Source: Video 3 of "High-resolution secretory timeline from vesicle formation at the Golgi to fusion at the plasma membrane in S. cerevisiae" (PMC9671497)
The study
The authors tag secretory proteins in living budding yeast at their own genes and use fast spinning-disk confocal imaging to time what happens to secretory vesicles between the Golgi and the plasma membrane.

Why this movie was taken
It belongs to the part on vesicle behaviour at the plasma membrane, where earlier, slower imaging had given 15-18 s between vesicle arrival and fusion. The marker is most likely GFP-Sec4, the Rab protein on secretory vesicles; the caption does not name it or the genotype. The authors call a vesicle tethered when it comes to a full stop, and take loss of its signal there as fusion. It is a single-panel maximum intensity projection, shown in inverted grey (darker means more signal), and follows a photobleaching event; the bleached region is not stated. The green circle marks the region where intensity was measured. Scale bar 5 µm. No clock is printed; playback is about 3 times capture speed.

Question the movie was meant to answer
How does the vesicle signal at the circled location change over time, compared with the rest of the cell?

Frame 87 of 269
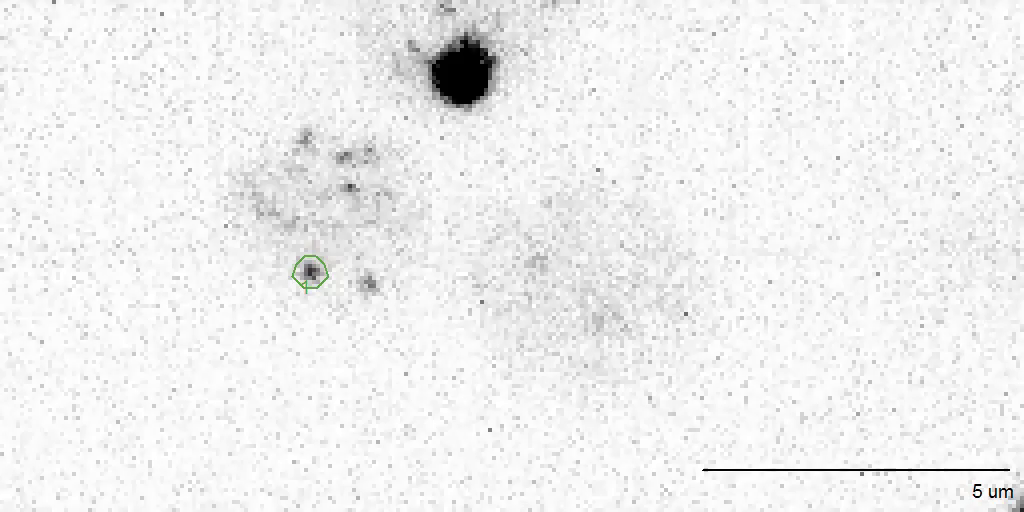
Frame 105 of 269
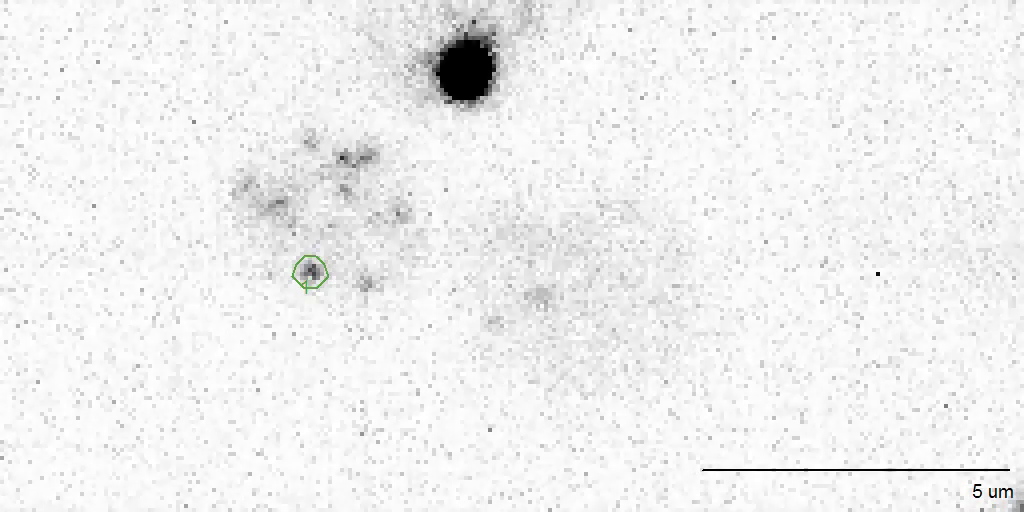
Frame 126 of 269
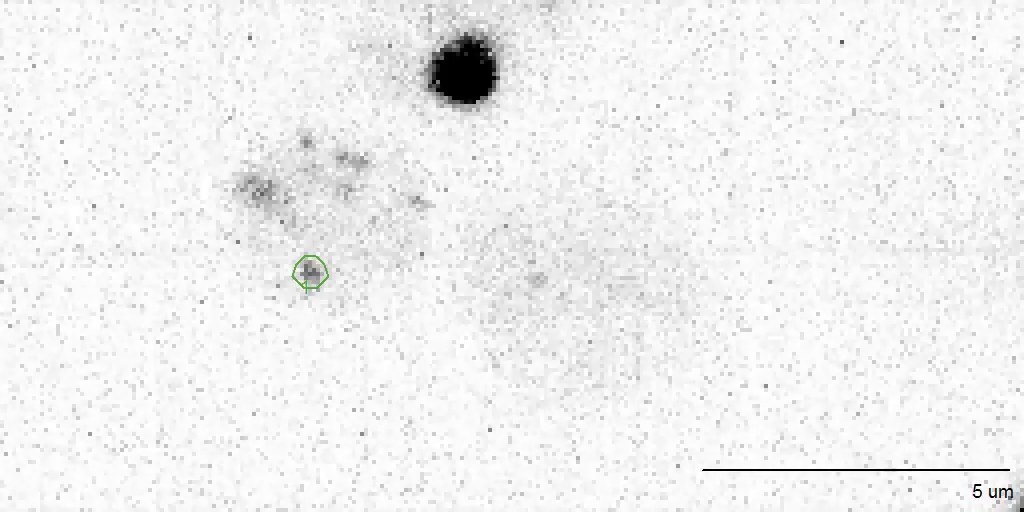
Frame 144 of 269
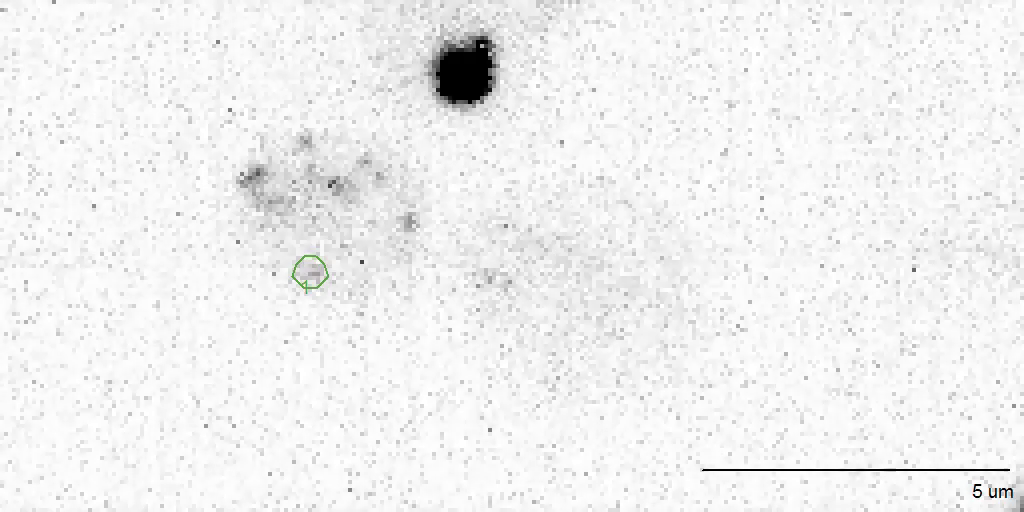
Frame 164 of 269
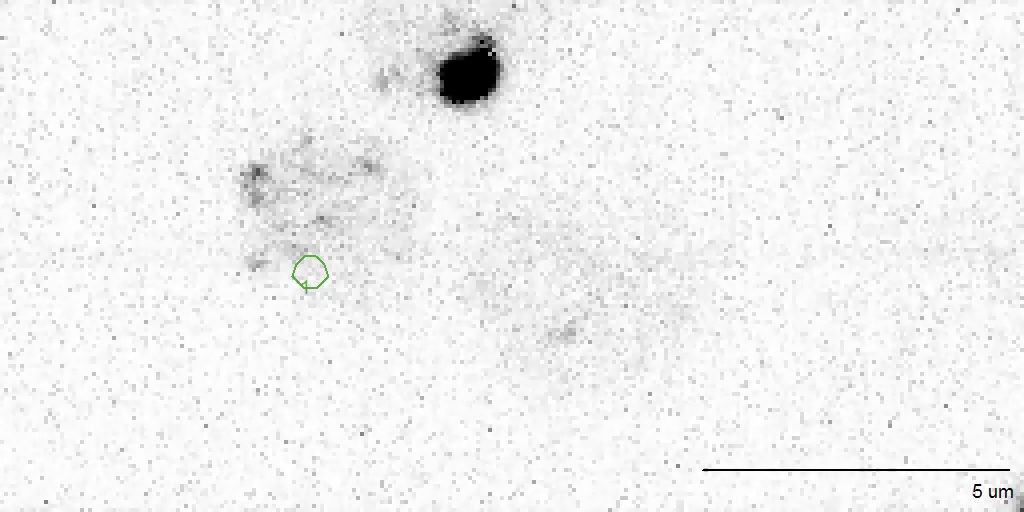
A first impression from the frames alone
Both best-followed losses pass through a pale, apparently broader intermediate instead of vanishing at once. Seen: the neighbour is compact at 100-105, a broader pale patch at 108 and only a trace by 115. The circled spot is dark at 138, pale and spread within the circle at 144-146, then gone. The notes read the circled remainder as a second, older vesicle. Inference: a similar intermediate at a second site suggests another reading, in which Sec4 briefly stays on or spreads in the plasma membrane after fusion before being extracted. If so, the fusion moment is the first drop, and timing to complete loss overstates the hold. Vesicles moving slightly in depth would look similar.

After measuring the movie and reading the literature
One Sec4 spot fades; the other leaves remnants
Of two Sec4 spots followed to their loss on a yeast bud, one faded over about half a second and the other dropped in steps leaving a compact remainder, but a spot in a second movie vanished almost at once, so a general spreading stage after fusion is not shown.

The first reader saw two vesicle sites on a yeast bud pass through a pale, apparently broader stage and suggested that Sec4 lingers or spreads in the membrane after fusion. Deciding this needs a fusion or cargo marker, the original stacks and many aligned losses, none available. The tests that could be run came out mixed.

A pale stage is present at 2 of 2 sites. The movie holds 150 distinct time points, about 0.17 s apart. The neighbouring spot, held about 5 s, fades with a time constant of 0.50 s (0.35-0.75); a one-point step is rejected. Its fitted width rises from 1.54 to 2.07 px by frames 108-110, but a dimmed compact spot looks that wide in 2% of trials, and in 7-8% for adjoining windows. Its signal more than halves meanwhile, so spreading alone does not explain it. It is also nearly three times as bright as the circle's first vesicle, so it may not be a single vesicle.

The circled site drops within one time point, holds a shelf for about a second, then drops again. It fits broad at 141-143, but at 144-146, the frames named as spread, it is compact (1.59 px, null p=0.12). The shelf lies near the first vesicle's position and is one to two vesicles bright. A remaining vesicle is the likelier explanation, although the broad 141-143 patch and a faint shoulder at 150-162 go against a pure one-vesicle account.

Against generality, the one measurable spot in Video 2 vanishes with a time constant of 0.10 s (0.01-0.30), indistinguishable from a step. So gradual loss is seen in 1 of 2 isolated spots. Bleaching and codec lag are excluded as main causes; depth movement is not.

The proposed biology is already the authors' model. Fig 6I draws Sec4 declining for about a second after fusion through Msb3 and GDI, Fig 6A shows a gradual decline in one example, and the Discussion places Msb3 action after fusion. Fig 3B plots the circled shelf and shoulder. An earlier paper describes Sec4 dwelling at the cortex after fusion.

What is left is a caution, not a finding: fusion is scored at the last visible frame while the model puts it at the start of the decline. For a spot that fades like the neighbour, this could add about 0.5 s to a 5 s hold, by inference. Cause and mechanism remain untested.

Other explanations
Depth movement or detachment, neighbour (about 30%): predicts dimming, widening and some shift; all weakly seen; a maximum projection cannot exclude it.

Staggered loss of several vesicles at the neighbour (about 25%): for, its brightness of nearly three first-vesicle units; against, a smooth decay and a single bright object seen moving into the site around frames 46-51. The authors mark a bright vesicle passing the circle then.

Lateral spreading alone (under 10%): predicts conserved total signal; fitted volume more than halves. Spreading with extraction stays possible.

Noise: can explain the neighbour's width (null p 0.02-0.08), not its gradual dimming and not the width at 141-143.

Lingering post-fusion Sec4 at the circle (about 20%): for, broad 141-143 and the 150-162 shoulder; against, compact again at 144-148.

Photobleaching: rejected as main cause; the bud mean moves only 16.7 to 16.2 over frames 96-153. Codec carry-over: rejected by the one-point bleach.

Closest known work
PMC9671497 (opened; source) is nearest: it already draws gradual post-fusion Sec4 loss with GAP and GDI action. Left over: a spot-width measurement and the possible effect on the last-frame timing rule, neither established here.
PMC4985162 (opened): its introduction says GFP-Sec4 particles dwell briefly at the cortex after fusion before disappearing, and its model has Sec4 move along the membrane to endocytic sites; it does not measure the shape of the loss in the passages read.
PMC5525284 (search listing only, not opened): models lateral diffusion of transmembrane cargo after fusion in TIRF; different protein and system.

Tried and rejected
Counting file frames as time points (119 of 269 are repeats). Fits at 112-121 and 150-162: too dim, unstable, hitting bounds. Aligned average of more losses: tracked candidates that were inspected were crowded, moving or slowly fading, so none was made. Video 2 arrowed vesicle: too noisy, label contaminates later fits. Width test power: true sigma 2.2 exceeds the null 95% limit in 88-99% of trials at the circle but only 53-75% at the neighbour's dim stage. The ring overlay was masked, so the circle's annulus is incompletely sampled. Calling the neighbour a single vesicle was withdrawn: its volume is nearly three times the circle's first vesicle. The Video 2 spot's loss is itself not confirmed as fusion.

